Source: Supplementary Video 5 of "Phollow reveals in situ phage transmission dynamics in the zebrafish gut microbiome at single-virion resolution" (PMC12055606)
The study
The authors tag phage capsids with fluorescent protein as they assemble inside bacteria (SpyTag on the major capsid protein, SpyCatcher fused to a fluorescent protein in the bacterium), then image phage replication and spread in culture and in the gut of transparent zebrafish larvae.

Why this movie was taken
It is part of the work on a P2-like phage from a zebrafish gut strain of Plesiomonas. It is live imaging of the anterior intestine of a 6-day-old larva, raised germ free and colonised with Plesiomonas carrying the tagged prophage. The green fluorescent protein AausFP1, shown in greyscale, marks both the bacteria and the tagged virions. Phage production in these experiments was induced with trimethoprim in the water; the caption does not state the treatment or time after it for this larva. Single panel; printed labels mark the intestinal lumen, mucosa, a bacterial cell and a virion. The printed clock runs from 0 to 14 s over 30 frames, so about 0.5 s apart. Scale bar 10 µm.

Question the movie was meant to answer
Where are the virions relative to the intestinal lumen and mucosa, and how, if at all, do they move over several seconds?

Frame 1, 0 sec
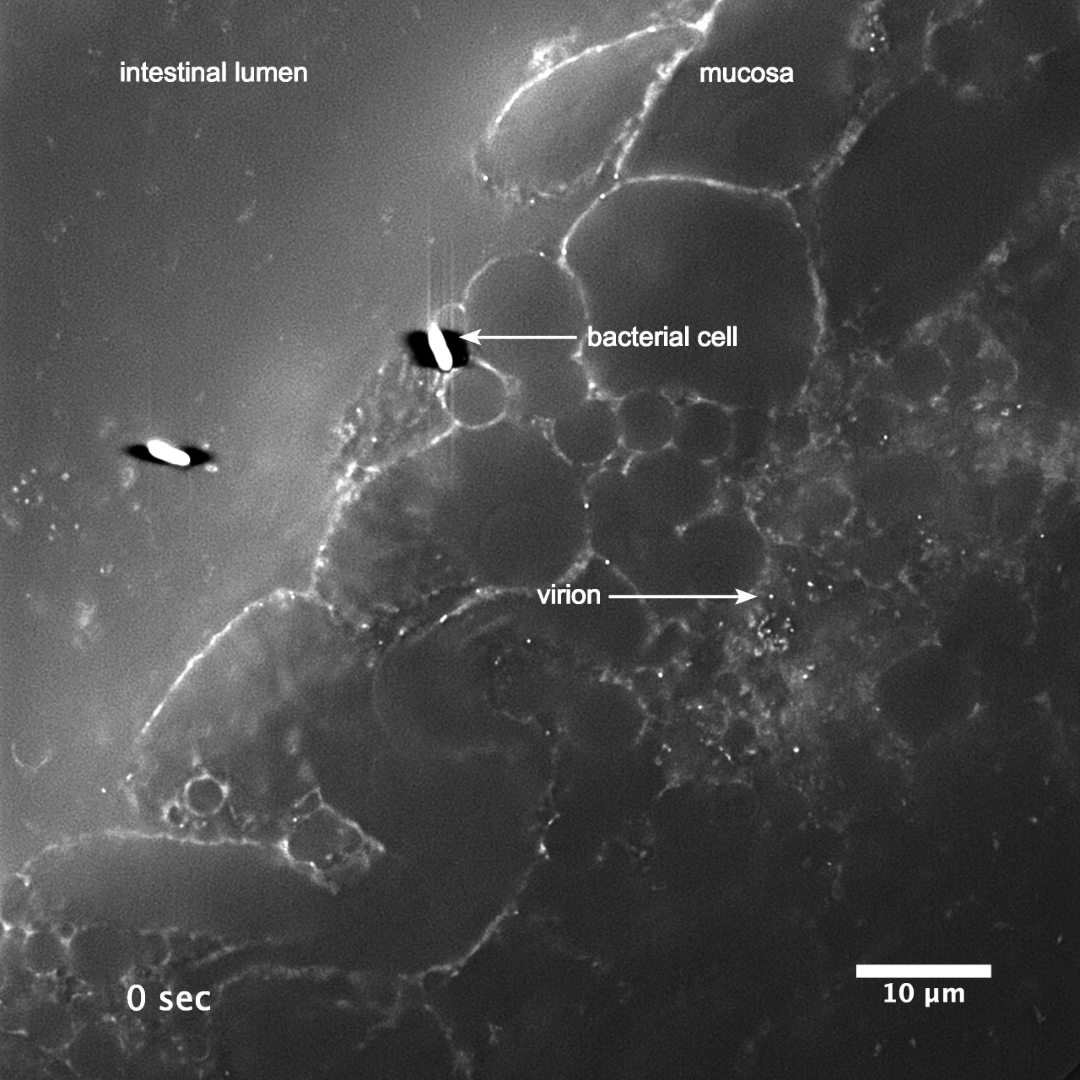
This gut holds a lysogen, a Plesiomonas strain carrying a P2-like prophage in its chromosome. When the prophage is induced, for instance by trimethoprim-induced DNA damage, the bacterium builds capsids. AausFP1-SpyCatcher bonds covalently to SpyTag on the major capsid protein, and lysis then releases labelled virions. Phages have no motor, so free virions move only by diffusion, gut flow or attachment to something that moves. The movie asks which of these applies in the lumen and in the mucosa.

At time zero two rod-shaped bacteria, each about 3.5 µm long, remain intact and full of AausFP1, one free in the lumen and one at the mucosal surface. Their dark surrounds are probably a reconstruction effect, not cleared zones. Small puncta, consistent with single virions or small clusters, occur in three settings: densely among the mucosal profiles, including the labelled virion; in a loose group in the lumen; and as sparse, dimmer, often smeared specks across the open lumen. Some bacteria have therefore probably already lysed, though no lysis is visible here.

The mucosa appears as rounded, dim-centred profiles with bright rims, probably epithelial cells and vacuoles or blebs. The rims and luminal haze could reflect bound virions, released AausFP1 or host autofluorescence, so not every bright spot is a phage. One frame cannot show movement.

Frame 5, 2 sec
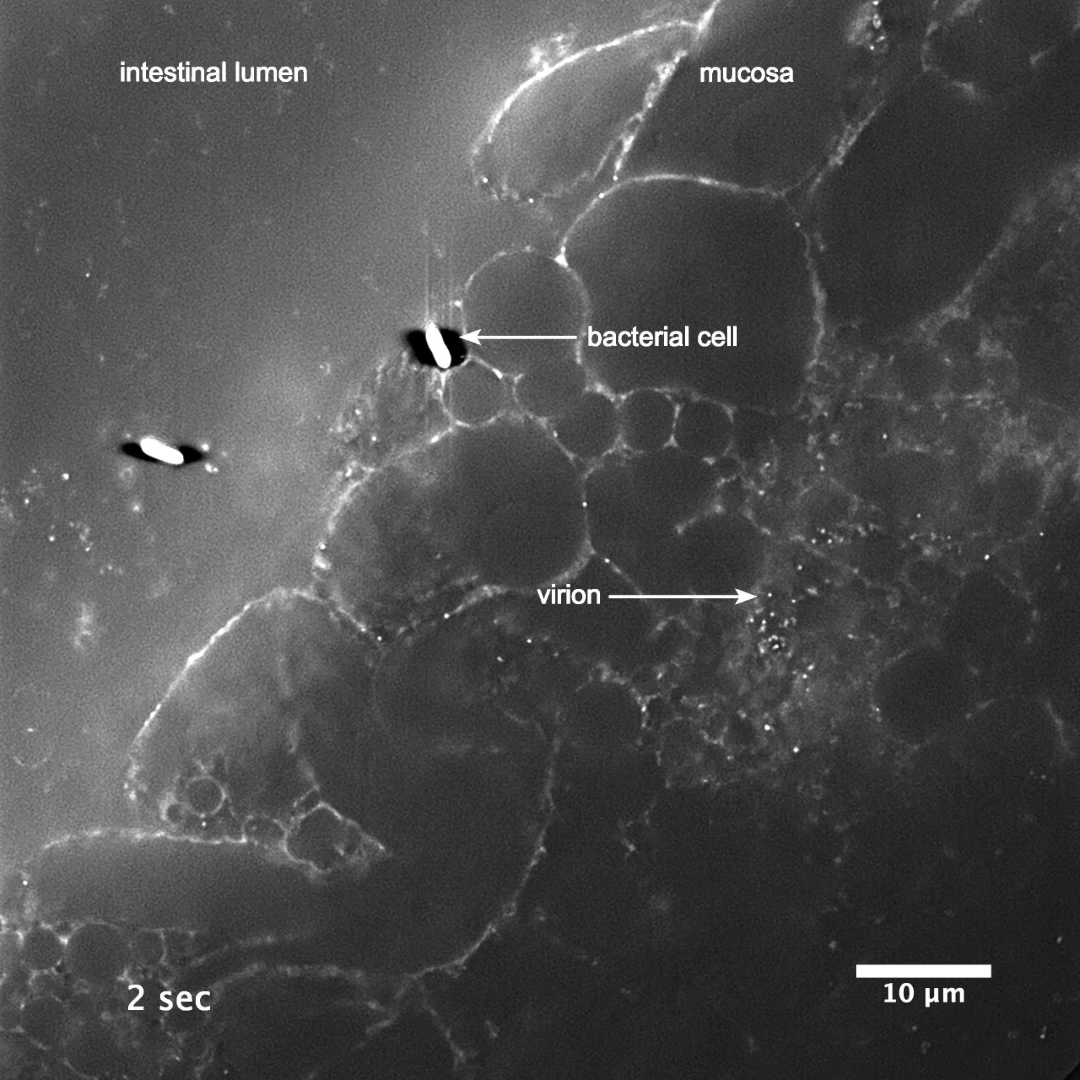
Virions in this gut already fall into held and mobile populations. A T4-sized phage in water has a diffusion constant near 3.7 µm²/s [PMC6848219] and should wander about 5 µm in 2 s, and a P2-like phage is no larger. Yet the labelled virion, present in every frame, shifts only about 0.15 µm, and a punctum on the border of one mucosal profile also stays in place. These are probably bound to, or wedged against, cell surfaces or mucus. The cluster below the labelled virion keeps to the same patch while its spots rearrange, so those particles are looser but probably confined.

The lumen is mixed too. A few puncta barely shift, while others in the loose group fade or appear nearby, by moving or by changing focus. In the open lumen the dim, smeared specks turn up in new places in each frame, as free virions diffusing through the focal plane would; the fastest may still be missed.

The luminal bacterium drifts about half a micrometre, keeping its orientation, with no sign of swimming. The puncta near its pole stay almost still, so they may not be attached to it. Its dark surround travels with it, supporting a reconstruction effect. Both bacteria remain intact, and the mucosal outlines shift only slightly, with no strong contraction.

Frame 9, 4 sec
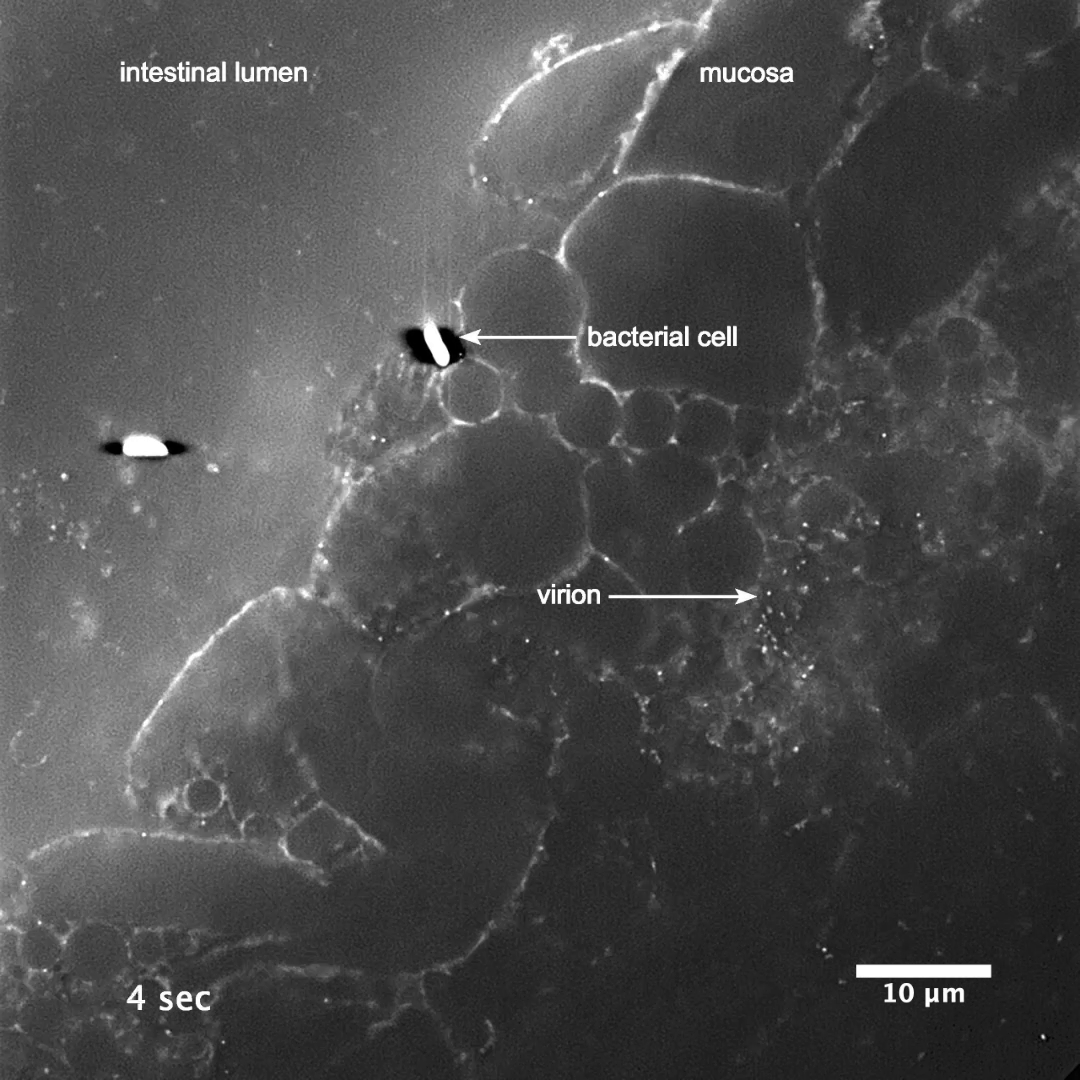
The lumen does not behave as a single moving fluid on this timescale. The luminal bacterium travels steadily away from the mucosa by about 1.3 µm and its long axis turns roughly 20 degrees, yet the nearest puncta hardly shift. Uniform gut flow would carry them all together. Instead, the larger cell moves while phage-sized particles, which should diffuse faster, stay put, so those virions are probably held in mucus or on debris. The pair left behind near the bacterium's pole further argues against attachment to that cell. Brownian motion or weak local flow could explain this cell's displacement; typical flagellar swimming would be far faster.

Among the mucosal profiles, the virion cluster still rearranges within its patch without spreading into the lumen, which continues to suggest confinement. The mucosal bacterium stays against the surface, apparently adherent or trapped. Small rounded profiles deeper in the mucosa sharpen while other borders fade, probably from slight tissue movement through focus. Neither bacterium lyses.

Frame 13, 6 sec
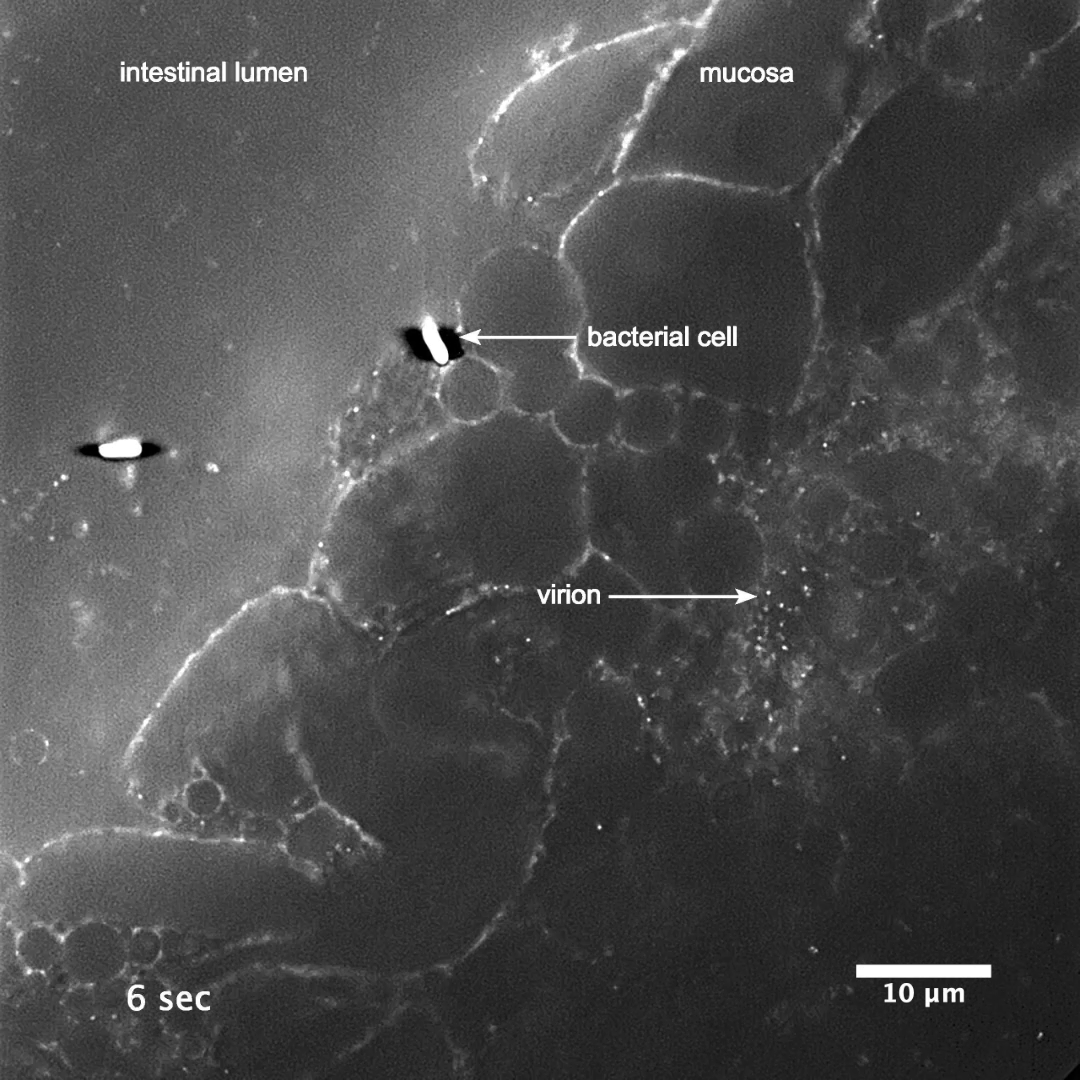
The luminal bacterium is moving persistently rather than jittering. It travels another 1.8 µm or so in the same direction, away from the mucosa, in small, even advances, at just under 1 µm/s. That persistence makes Brownian motion alone less likely and favours a weak local current, slow impeded swimming, or a pull from mucus or debris; the movie cannot separate these.

The bacterium slides past puncta that stay in place, including the one left behind its trailing pole and the two beside it. This strengthens the case that these puncta are held in luminal material and are not attached to the cell. Farther off, puncta in the loose group change neighbours or focus, so luminal mobility is mixed.

Puncta on the luminal border of a mucosal profile and at a junction between profiles persist, consistent with binding or trapping there. The cluster near the labelled virion still rearranges within its patch. Deeper outlines fade or appear, probably through focal shift. Both bacteria remain intact.

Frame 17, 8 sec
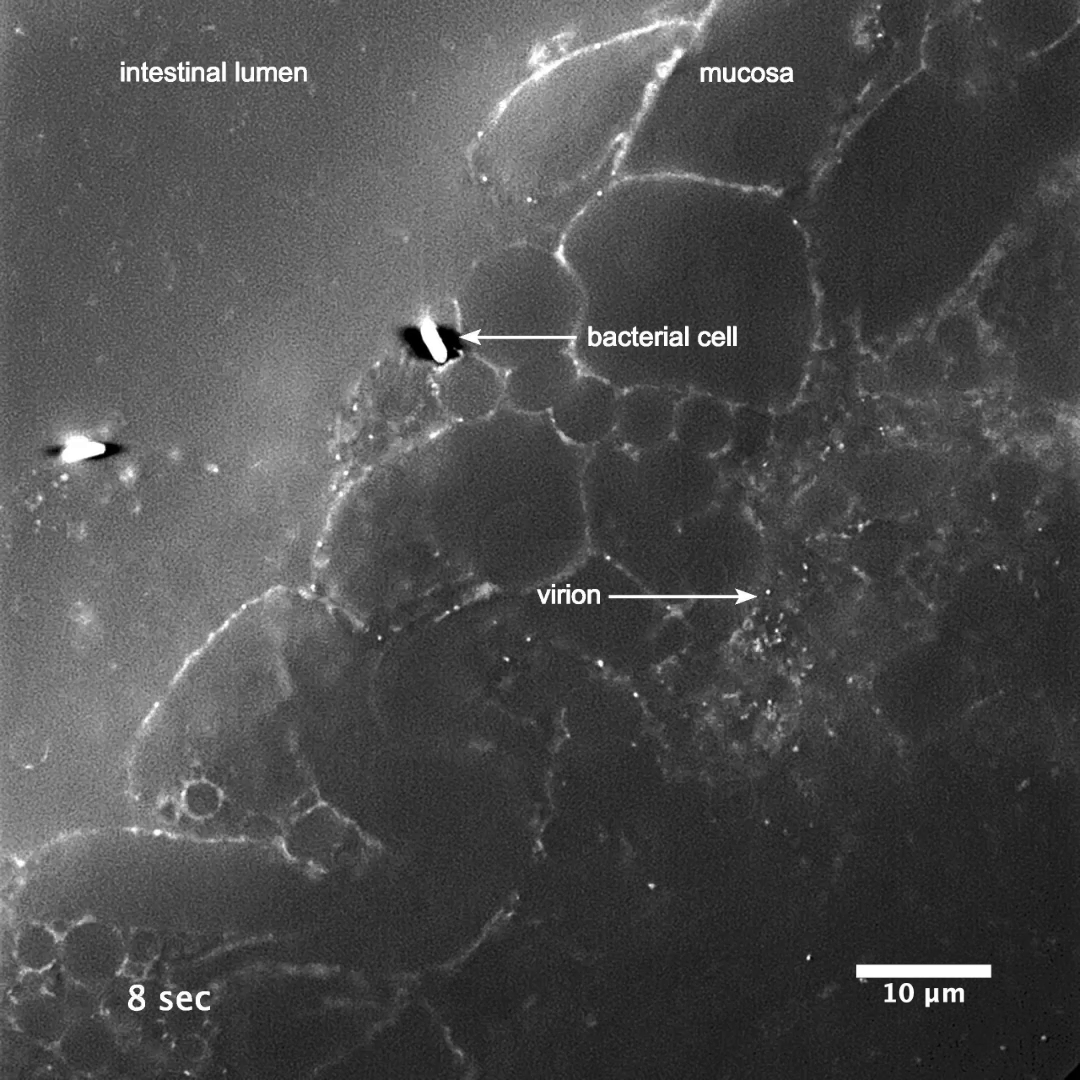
The luminal bacterium is now moving faster, covering about 3 µm away from the mucosa in fairly even steps, or roughly 1.5 µm/s. Its long axis lies close to its path, and the direction has persisted, so Brownian motion is increasingly unlikely as the sole cause. In liquid culture Plesiomonas shigelloides carries a tuft of three or four flagella at one pole [PMC4481668], so slow, impeded swimming gains some support, though a narrow current or a pull from mucus remains possible. The cell's wedge-like outline at the end probably reflects tilting or motion during image capture; there is no burst or loss of AausFP1 to suggest lysis.

The bacterium passes just beside a punctum that barely moves, while the two puncta behind it and a diffuse patch alongside also remain. A broad current would carry these too, so they are probably held in luminal material.

In the mucosa, the border and junction puncta persist, and the virion cluster keeps rearranging within its patch. This local motion without visible spread still fits confinement, though focus changes contribute. The mucosal bacterium stays lodged at the surface.

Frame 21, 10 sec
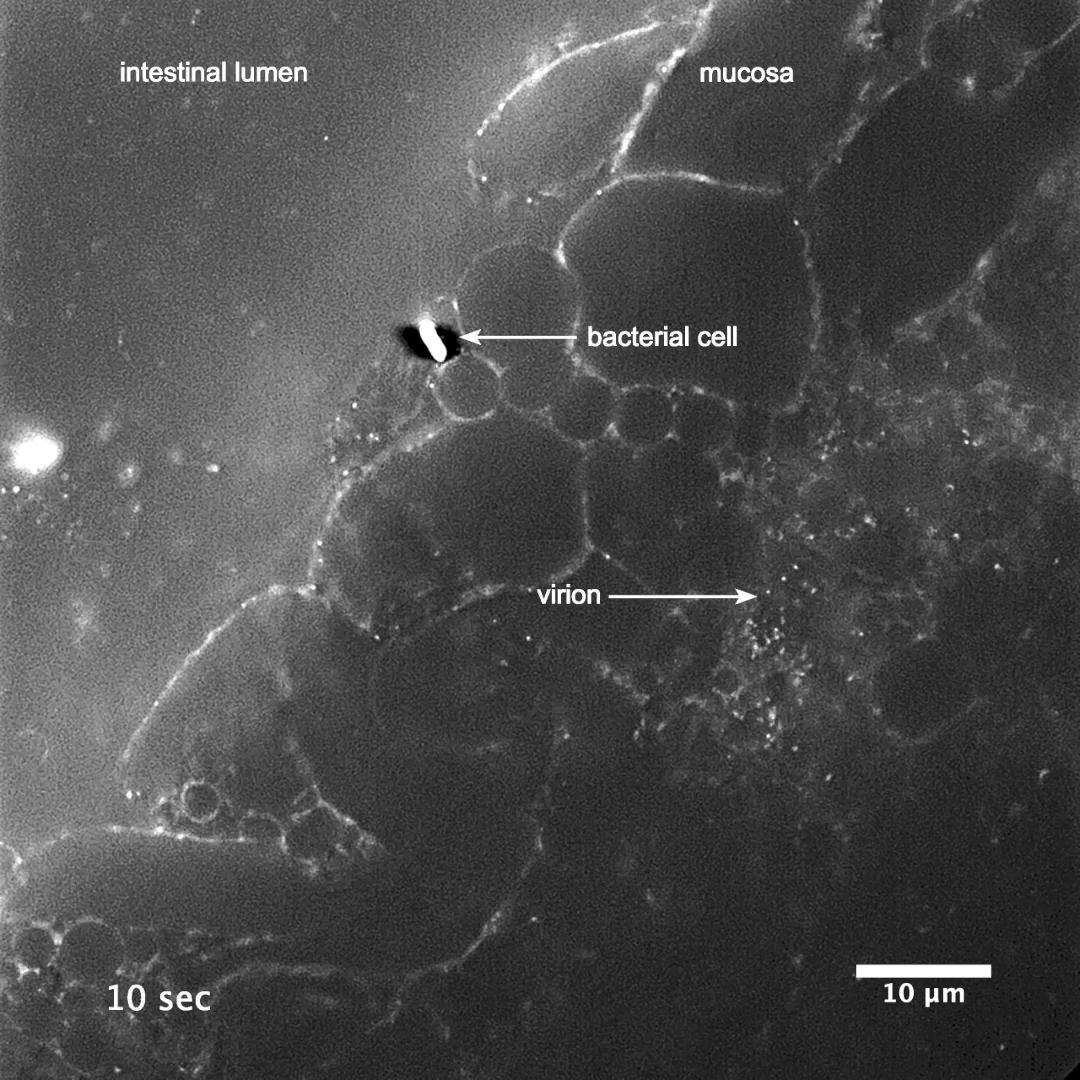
The luminal bacterium is probably tilting or moving out of the focal plane while it keeps travelling away from the mucosa. Its AausFP1 signal changes gradually from a wedge to a soft round glow as the cell covers about 3.4 µm in 2 s. The earlier wedge fits the start of this change. Rounding before lysis is possible, but the signal stays concentrated, so lysis is not shown.

Its speed has risen across successive intervals, now to about 1.7 µm/s. That could reflect faster local flow or less drag away from the wall, or swimming. The diffuse patch and puncta it passed stay behind, so they are still not being carried along. Bright puncta now sit beside it, but focus or diffusion could bring them into view, so they are not evidence of release.

The mucosal virion cluster rearranges within its patch, still consistent with confinement. On the stippled profile below the mucosal bacterium, one punctum that has held its position from the start is joined by a close neighbour, by arrival or refocusing. The mucosal bacterium stays attached or wedged at the surface, creeping slightly toward the lumen with the tissue.

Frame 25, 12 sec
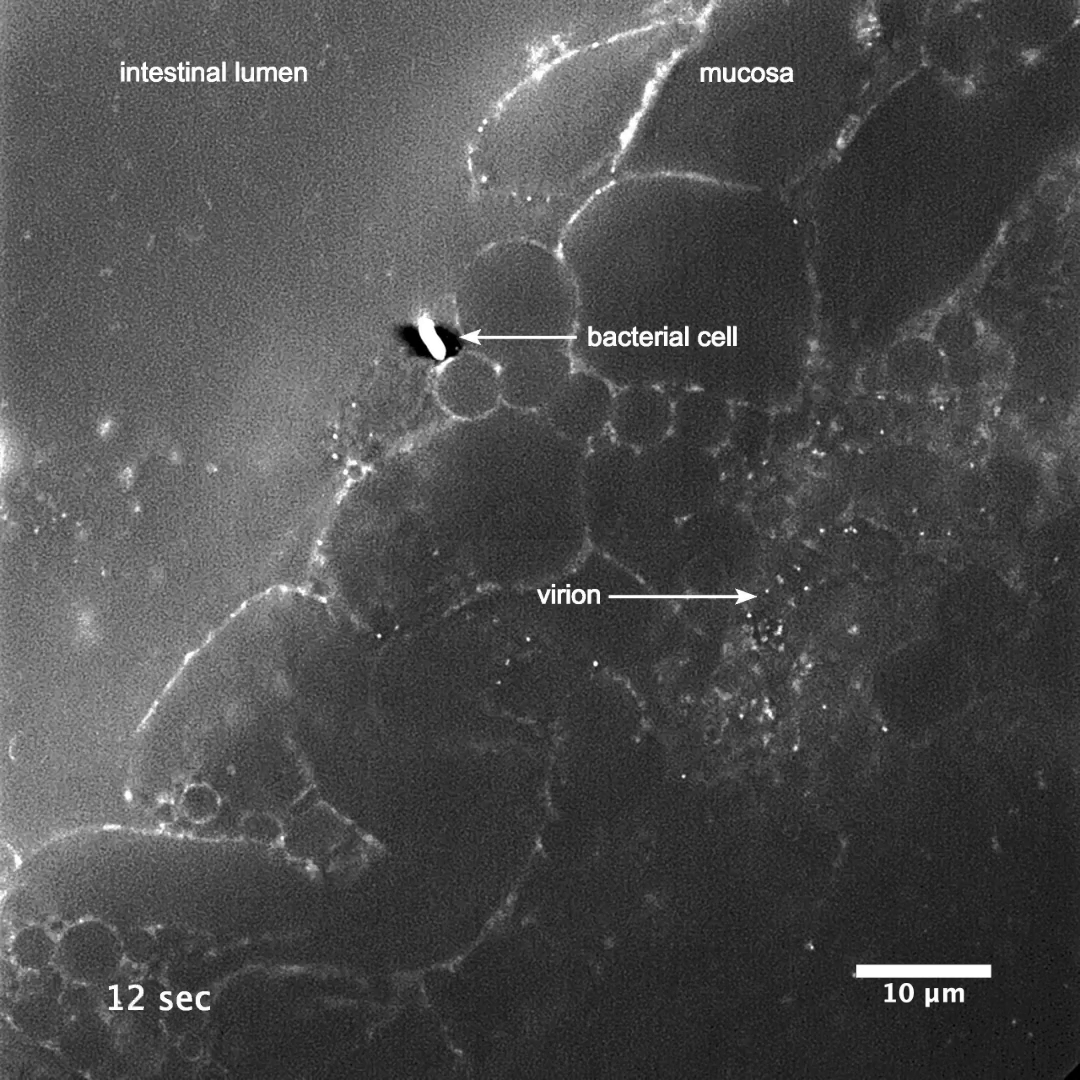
The luminal bacterium leaves the imaged region, still travelling away from the mucosa at close to 2 µm/s. Its AausFP1 signal stays a compact glow until only its fringe remains, so it exits without visible lysis. The earlier acceleration has probably levelled off; whether flow, swimming or a mucus pull drove it stays unresolved.

The larger, blurry patches in its wake keep their spacing, whereas the fine puncta beside its path change arrangement within half a second without leaving as a group. The lumen thus probably contains held aggregates alongside more mobile virions, although focus contributes.

The mucosal virion cluster reshuffles again within its patch and does not visibly spread into the lumen. A small ring with bright puncta gradually sharpens on the luminal border of one mucosal profile, probably a vesicle or bleb entering focus, perhaps with virions on it. Deeper round profiles sharpen too, which suggests slight tissue movement. Puncta at the profile tip persist, supporting local retention, and the mucosal bacterium remains intact and in place.

